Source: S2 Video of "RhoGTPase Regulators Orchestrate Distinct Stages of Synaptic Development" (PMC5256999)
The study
The authors lower or raise the levels of proteins that regulate small RhoGTPases (GEFs, GAPs and GDIs) and examine dendritic spines in cultured rat hippocampal neurons. For one poorly known putative GAP, ARHGAP23, they also use migratory CHO.K1 cells, where actin organisation and cell-substrate adhesions are easier to see.

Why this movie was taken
It is the control for a companion movie of a CHO.K1 cell that also expresses ARHGAP23-GFP. Here a CHO.K1 cell expresses only paxillin-mCherry, a marker of adhesions (shown in magenta; label "Control / Paxillin"). The cell is on fibronectin-coated glass at 37 °C, imaged within about 1 hour of plating by TIRF microscopy, which shows mainly the part of the cell close to the glass. Single panel, 61 frames, clock printed from 0 to 600 sec, so 10 s per frame as the caption states (the methods say every 5 s). Scale bar 20 µm.

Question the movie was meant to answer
In a control cell, where are paxillin-marked adhesions, and how do their size, shape and number change, if at all, over 10 min, including at the cell edges?

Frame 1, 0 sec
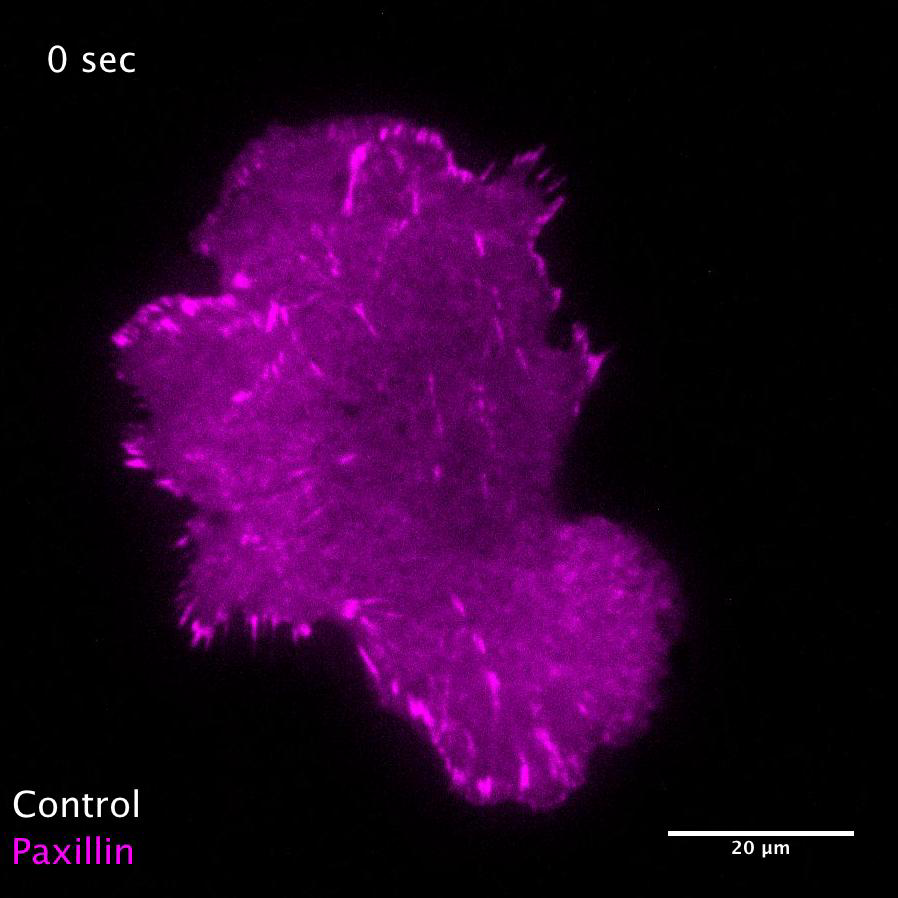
This CHO cell holds the fibronectin through integrins, whose cytoplasmic tails gather paxillin, talin, vinculin and other proteins into adhesions that couple to actin. In migrating cells generally, Rac-driven actin polymerisation pushes the edge forward over small nascent adhesions. These either disassemble within a minute or so or, under Rho-dependent myosin activity, elongate into focal adhesions that later slide or disassemble. Paxillin is also a scaffold for GEFs and GAPs, so adhesions both respond to and help set local GTPase activity. This control shows the turnover against which added ARHGAP23 will be judged.

The cell is already well spread and has several lobes, with no single front. Paxillin is concentrated in short, mostly radial streaks along much of the margin, and it fills the notch corners between lobes, where traction is probably focused. Longer streaks, the longest about 9 µm in the upper lobe, lie further inside; these are probably mature adhesions that the edge has advanced past. One broad, rounded lobe differs: its outer margin carries only faint puncta over a diffuse haze, which is largely unbound paxillin near the glass. It may be a fresh protrusion with nascent adhesions, but a single frame cannot show whether it is advancing.

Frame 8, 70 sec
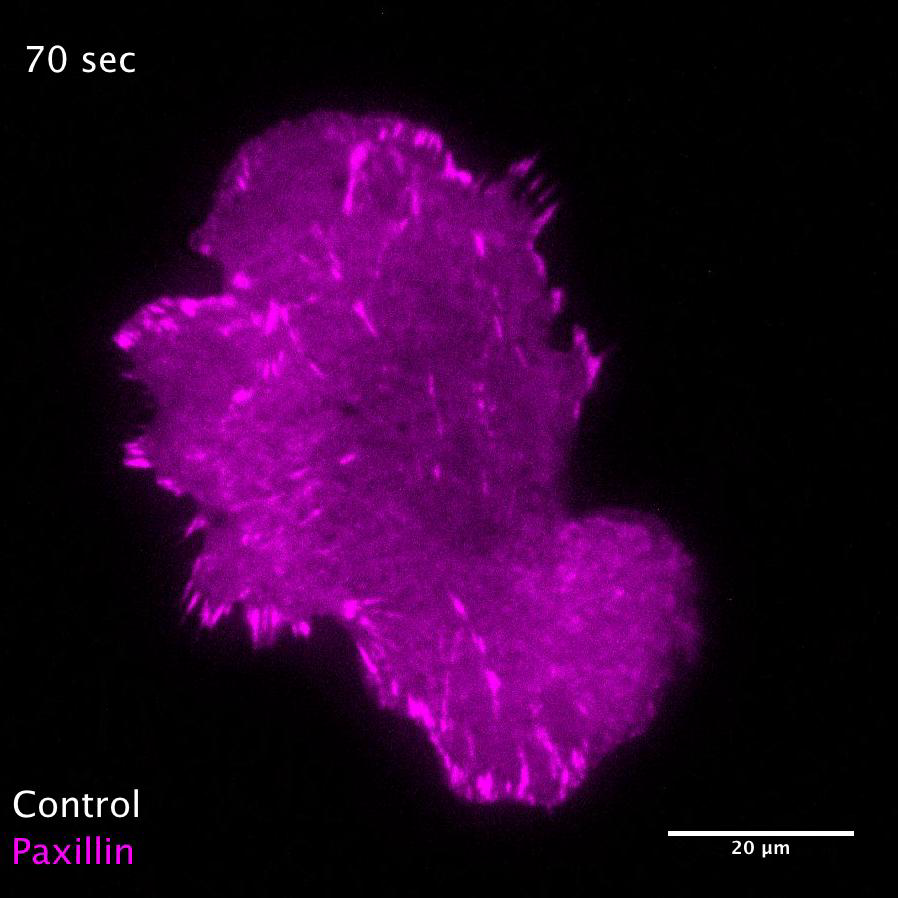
The cell is now clearly protruding on some lobes while other edges hold or draw back, so protrusion is regulated locally. The broad rounded lobe gains 2-3 µm along most of its free edge in 70 s, which supports reading it as a fresh protrusion. Its margin still shows only diffuse paxillin and faint puncta, so actin polymerisation, probably Rac-driven, seems to be outrunning adhesion maturation there.

Between this lobe and the lower lobe, a thin sheet carrying puncta also pushes out and fills the concave margin. Beside it, the lower lobe gathers paxillin into a new cluster whose signal nearly doubles, well beyond the roughly 10% rise of the cell as a whole. The upper lobe shows a similar step: its margin advances by nearly 1 µm, and faint puncta at its left edge become distinct short streaks. The lower-left adhesions also lengthen and brighten modestly into a radial fringe. All this is consistent with paxillin recruitment under actomyosin activity.

By contrast, the concave left margin withdraws by about 0.5 µm and an adhesion on the upper-right spikes slides inward by more than 1 µm, as expected where contraction exceeds protrusion. The long interior adhesions barely change, so turnover over this minute is concentrated at the periphery.

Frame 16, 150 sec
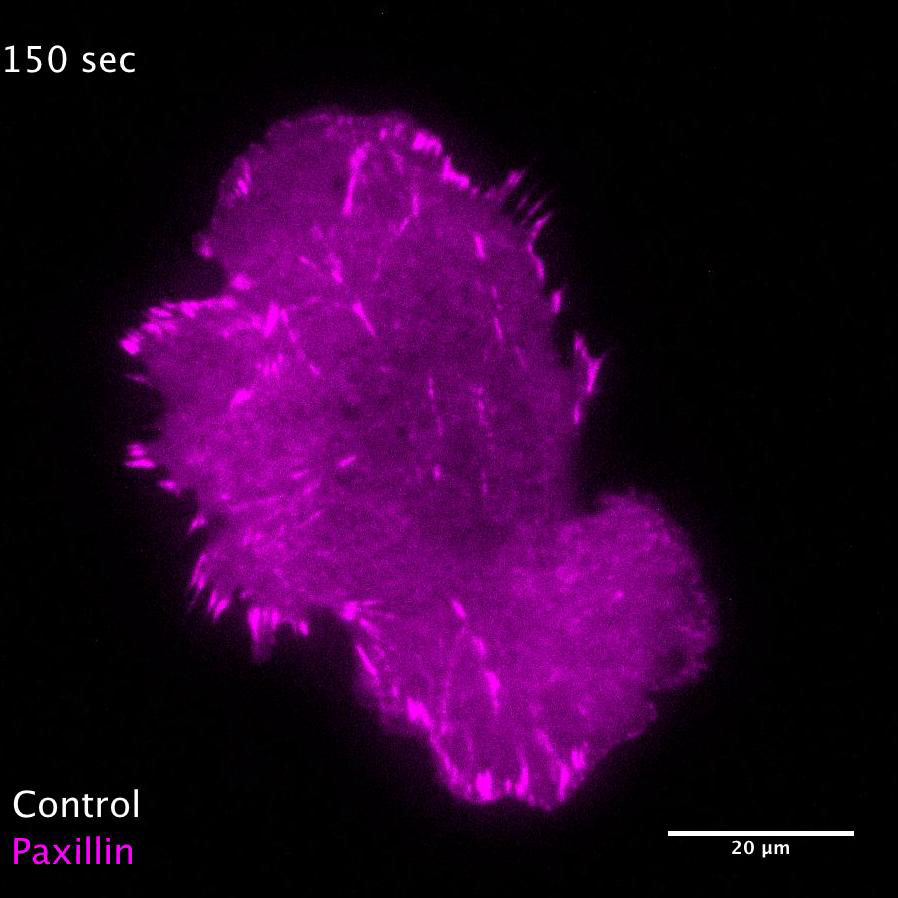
The broad lobe is starting to adhere to the ground it has gained. Its outer margin moves about 1.5 µm, most of it by 130 sec, and then pauses as the smooth haze along the rim resolves into small paxillin puncta. These are probably nascent adhesions that link integrins to actin behind the leading membrane. None has yet grown into a streak, so maturation has probably not begun there. A dark pocket near the rim suggests membrane lifted off the glass, so contact is still incomplete.

The lower lobe behaves differently on its two sides. The punctate sheet that filled the space next to the broad lobe now gains little, while the opposite, left flank pushes a faint sheet about 1 µm past its older adhesions. On the upper lobe's right shoulder, paxillin meanwhile condenses into a dense cluster just behind an almost still margin.

Elsewhere the cell pulls in: along the lower-left margin and the upper-right spikes, membrane withdraws between adhesions, while at the left corner and the spikes streaks shift about 1-2 µm inward. This fits sliding under contraction, or loss of paxillin from their outer ends. The lower-left fringe that had been lengthening has thus begun to draw back, while the long interior adhesions persist.

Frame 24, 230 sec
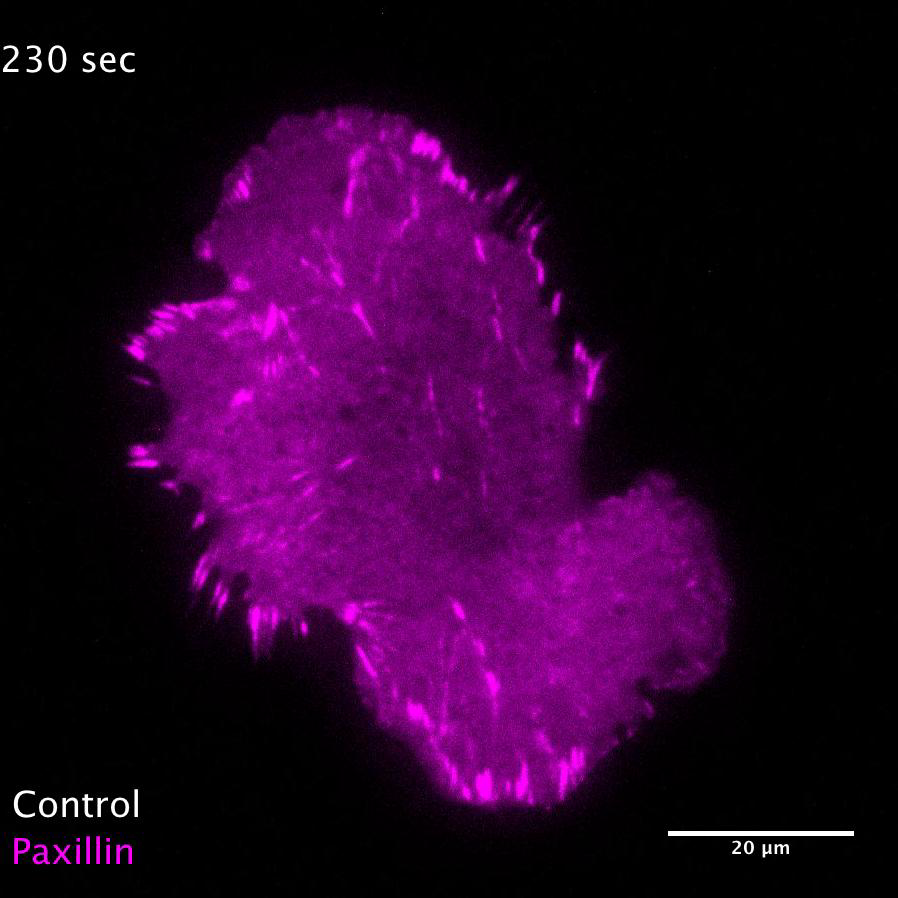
The broad lobe is still winning ground, but unevenly. Its outer margin gains about 1-2 µm, mostly between 160 and 190 sec, then nearly stalls while the upper corner, next to the shoulder facing the main cell body, extends by 2-4 µm. Actin assembly is probably shifting between sectors of the rim. Some paxillin puncta now lie a few micrometres behind the margin as small bright spots, but none has become a long streak, so most of the new contacts still look nascent.

The small sheet between the lower and broad lobes did not last. Its membrane draws back by 200-230 sec, leaving separate puncta along a scalloped edge and a deeper notch against the broad lobe. Those contacts probably hold the membrane locally but not the sheet between them.

Contraction continues on the left, where membrane withdraws by more than 1 µm and dark gaps open between adhesions. The adhesions are not fixed anchors: those at the left corner slide inward by 0.5-1 µm, and one at the upper-right spikes by about 0.9 µm, persisting at the tips of what are probably retraction fibres. They probably resist the pull while yielding to it. The longer interior adhesions remain largely stable.

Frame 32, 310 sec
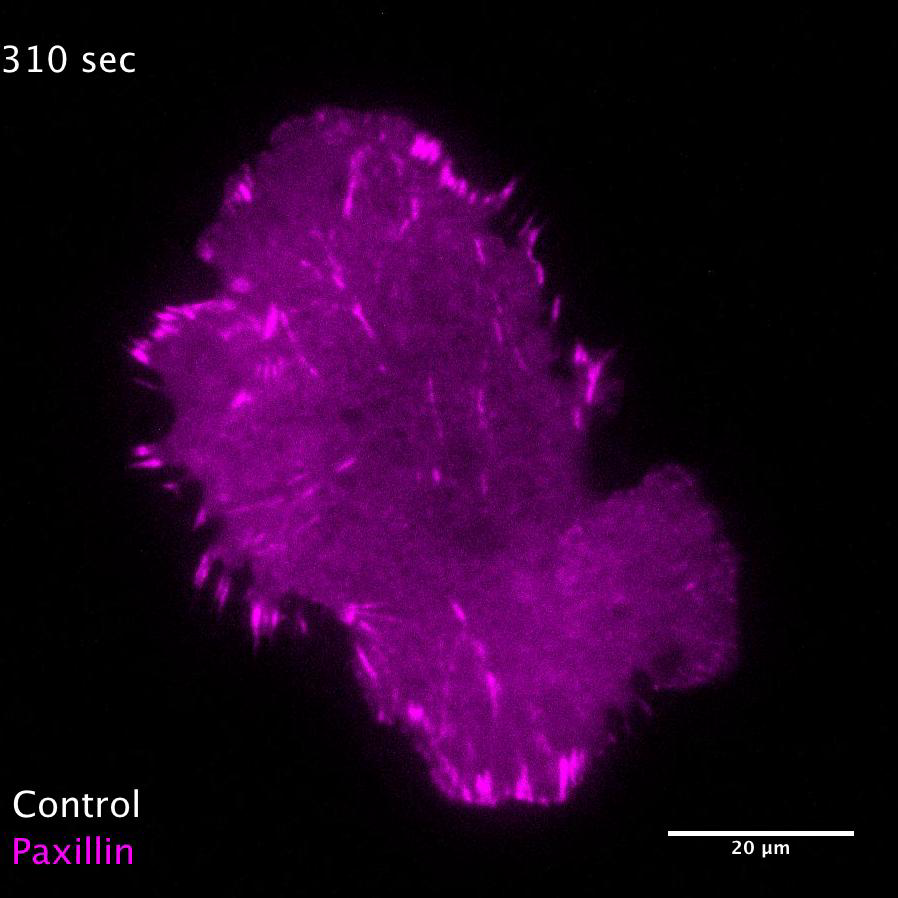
The broad lobe's advance is slowing: its outer margin gains only about 1 µm in 80 s, nearly all before 270 sec, and its upper corner 1-2 µm. Paxillin puncta there remain small and sparse, so they have probably not yet matured, even where the membrane has nearly stopped.

Between this lobe and the lower lobe, the cell keeps retreating. The notch deepens into a ragged edge with thin tethers, probably retraction fibres, ending at small residual contacts.

The lower lobe keeps a firm hold at its tip. The contacts there and the neighbouring cluster facing the broad lobe keep their paxillin while the cell as a whole dims slightly, and the cluster looks more consolidated. Further back on the lobe's left flank, an older thick adhesion continues to lose paxillin faster than that dimming, so exchange is local.

The upper lobe's left shoulder draws in by up to about 1 µm beside adhesions that stay put. On the lower left, withdrawal continues and the stranded streaks become thinner and dimmer, consistent with disassembly plus some bleaching. By 300 sec, a faint sheet appears beyond one upper-right spike, suggesting that protrusion can restart from a retained adhesion.

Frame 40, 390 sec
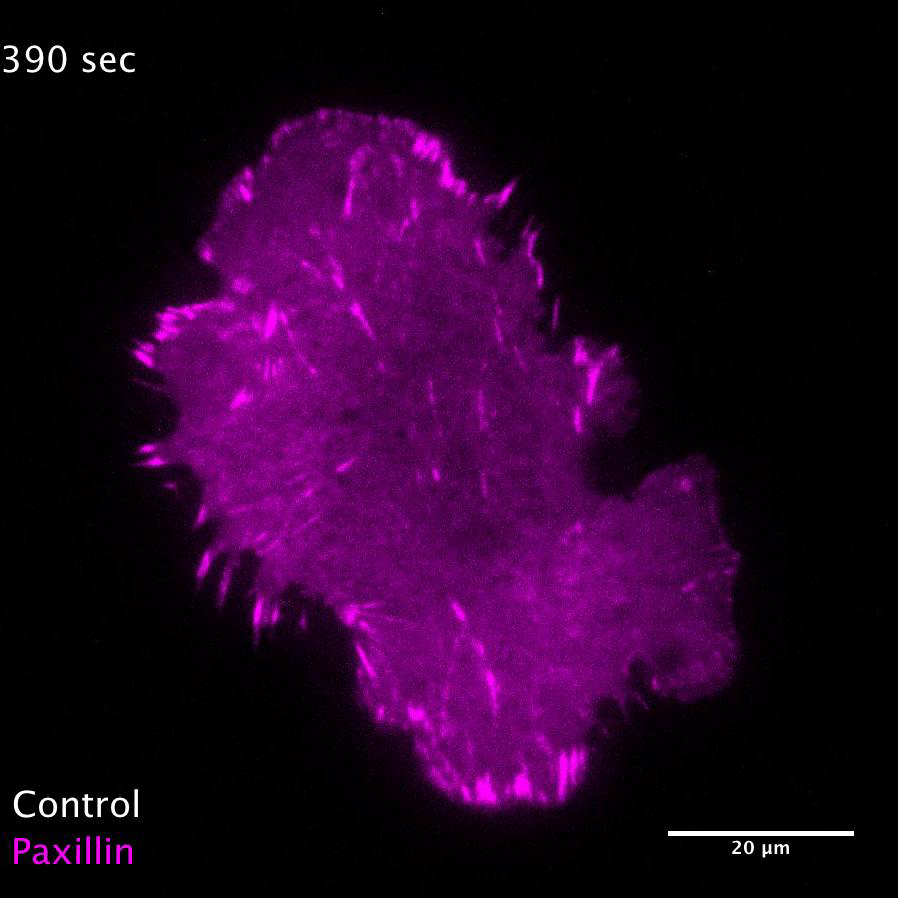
The broad lobe is passing from protrusion to holding. Its outer margin has nearly stopped and flattens, even bowing slightly inward between contacts, while paxillin gathers into discrete puncta and a few short streaks there. This suggests that actomyosin now pulls on some of the new integrin contacts, although most remain small. Growth is confined to its corners: the upper and lower ones each extend by about 2 µm, and a paxillin spot brightens just behind the upper one.

The upper lobe's crown is also almost stationary, while its left shoulder dips further until about 350 sec and then partly refills. A fine row of puncta now lines the rim of both, so edges that have paused or just recovered seem to gain adhesions.

The sheet at the upper-right spike fans out by about 2 µm while the bright adhesion at its base persists and gains some paxillin. This strengthens the idea that a retained adhesion can support renewed, probably Rac-driven, protrusion.

Retraction continues between the broad and lower lobes and on the lower left, where most stranded adhesions creep inward by less than 1 µm while the membrane between them falls back. The long interior adhesions barely change.

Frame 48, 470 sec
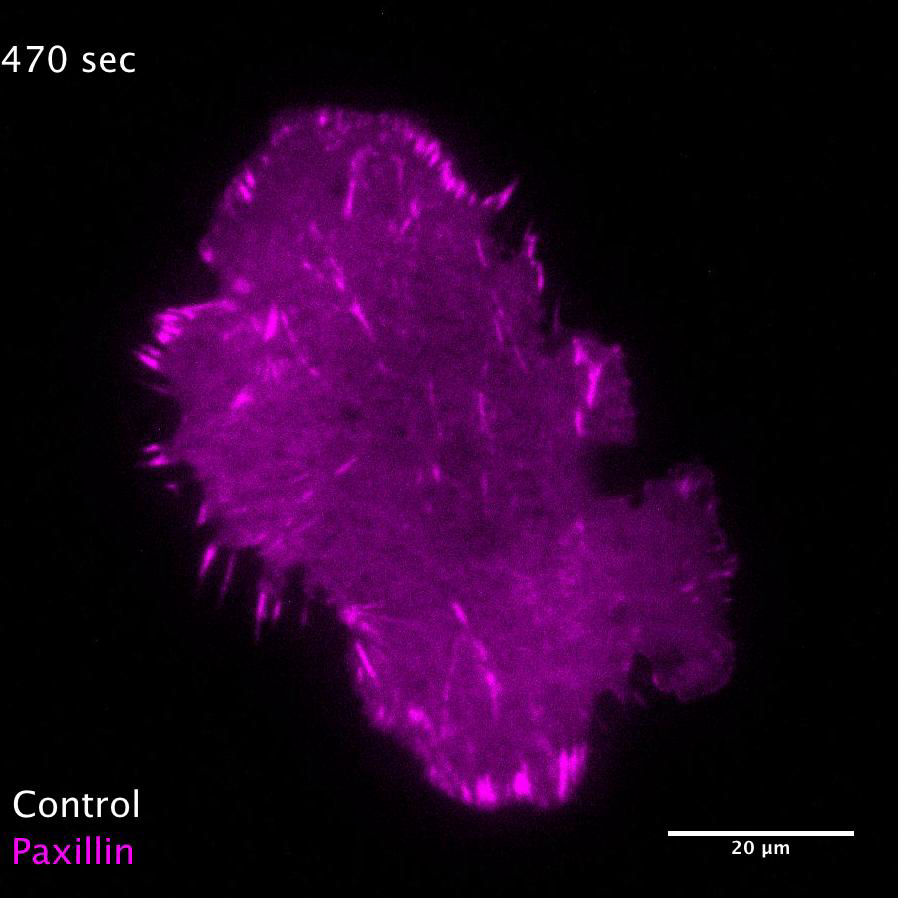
The broad lobe has tipped from holding into slight withdrawal. Its upper corner, which had still been extending, turns ragged and pulls back by about 1 µm, and the outer margin scallops inward while short paxillin streaks persist along it. Contraction, probably myosin-driven, now seems to outweigh actin assembly there, with the small contacts resisting it locally rather than stopping it.

The upper lobe answers differently. Its margin hardly moves, but paxillin at its right shoulder spreads from a few clusters into a row of separate, short radial streaks. This suggests that a paused edge reorganises the adhesions it has, probably along the actin that pulls on them, since the shoulder as a whole gains no paxillin.

The renewed sheet beside the upper-right spikes fills in and gains a sharper edge. Its outer edge gains little ground, while its lower corner advances about 1 µm toward the notch, so it may be settling onto the fibronectin as it turns. An isolated streak just above it nearly disappears, consistent with disassembly or with the thin process lifting slightly off the glass. Stranded lower-left adhesions shift inward by roughly 0.5-1 µm, and the long interior ones largely persist.

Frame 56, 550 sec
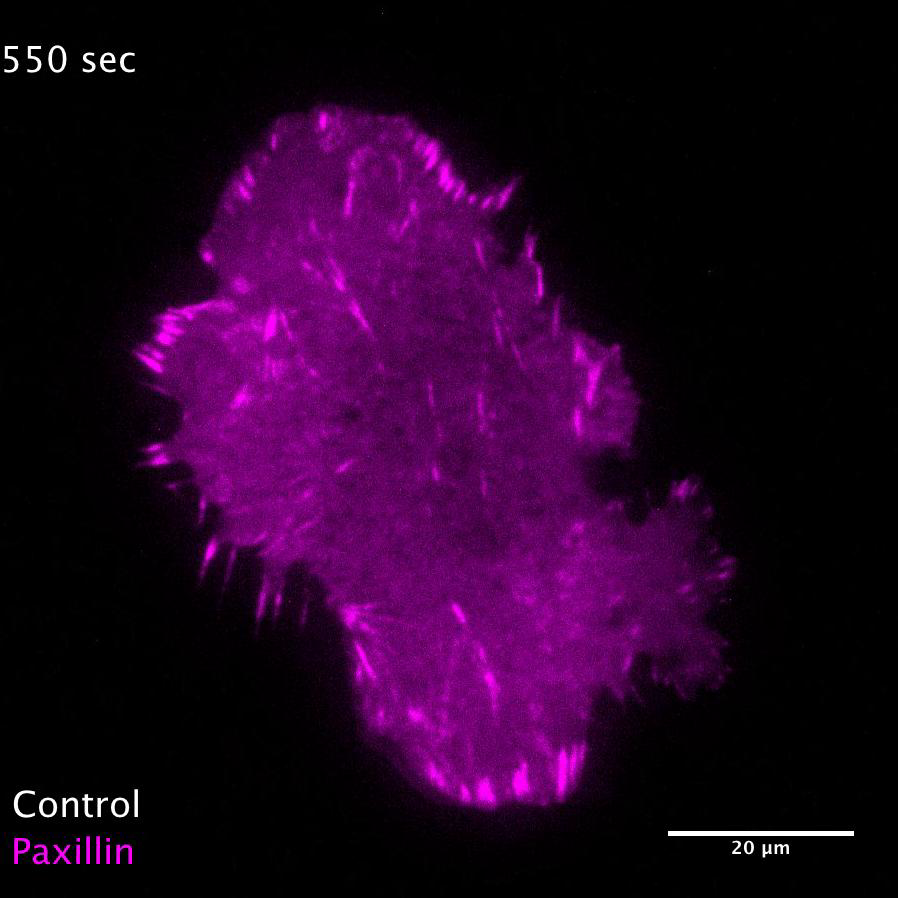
The broad lobe is now in clear retraction, and its new contacts are being tested by load. Its last smooth sector, the rounded lower corner, turns scalloped and spiky from about 500 sec, while membrane between contacts draws back about 2-3 µm, more in the notch beside the upper corner. At that corner, diffuse paxillin resolves into a tight cluster of short streaks at the tip of the receding edge, and spots beside the notch toward the lower lobe grow, one into a streak. This fits contraction acting through a few integrin contacts that enlarge while the unanchored membrane between them gives way.

As that lobe retracts, the cell advances elsewhere. The lower lobe's left flank pushes out by 1.5-2 µm, mostly after 510 sec, and an adhesion just behind it brightens. At the upper right, membrane refills the gap above the renewed sheet, and the streak there is distinct again: either paxillin has returned or the process has settled back onto the glass. The sheet itself spreads by about 1 µm.

The upper lobe holds its line: its shoulder streaks persist, and the fine puncta along its top give way to fewer, more distinct contacts. Stranded lower-left and long interior adhesions mostly stay put.

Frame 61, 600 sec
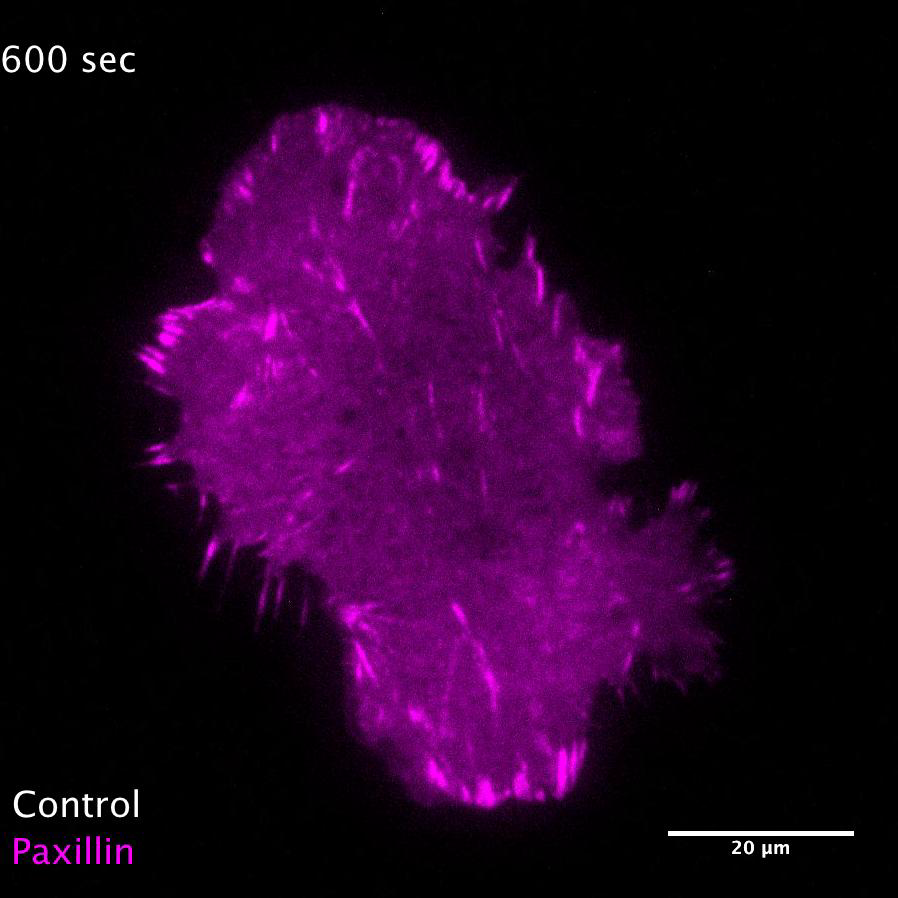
The broad lobe ends the movie still retracting, somewhat more slowly and with its load probably on fewer contacts. Membrane at its lower corner withdraws about another 1-2 µm and thins to fine spikes, while the paxillin clusters at its upper and outer tips hold their places. Beside the notch toward the lower lobe, the recently formed streak persists and a second spot in line with it enlarges, consistent with adhesions being reinforced as the edge falls back.

Protrusion has not stopped elsewhere. The faint sheet on the lower lobe's left flank spreads up to about 1 µm further, still low in paxillin, beyond an adhesion that keeps brightening behind it. The renewed sheet at the upper-right spikes creeps about 1 µm toward the notch. Rac activity is probably still local and shifting.

The upper lobe and the long interior adhesions hardly move, and most stranded lower-left adhesions have thinned further. Across 10 minutes, this control cell rearranges adhesions mainly at its margins: protruding edges carry faint puncta, pausing or retracting ones short streaks that often slide inward, and interior adhesions largely persist. The left side gives up ground while the broad lobe and the lower and right flanks gain it, so the footprint shifts by about 3 µm.

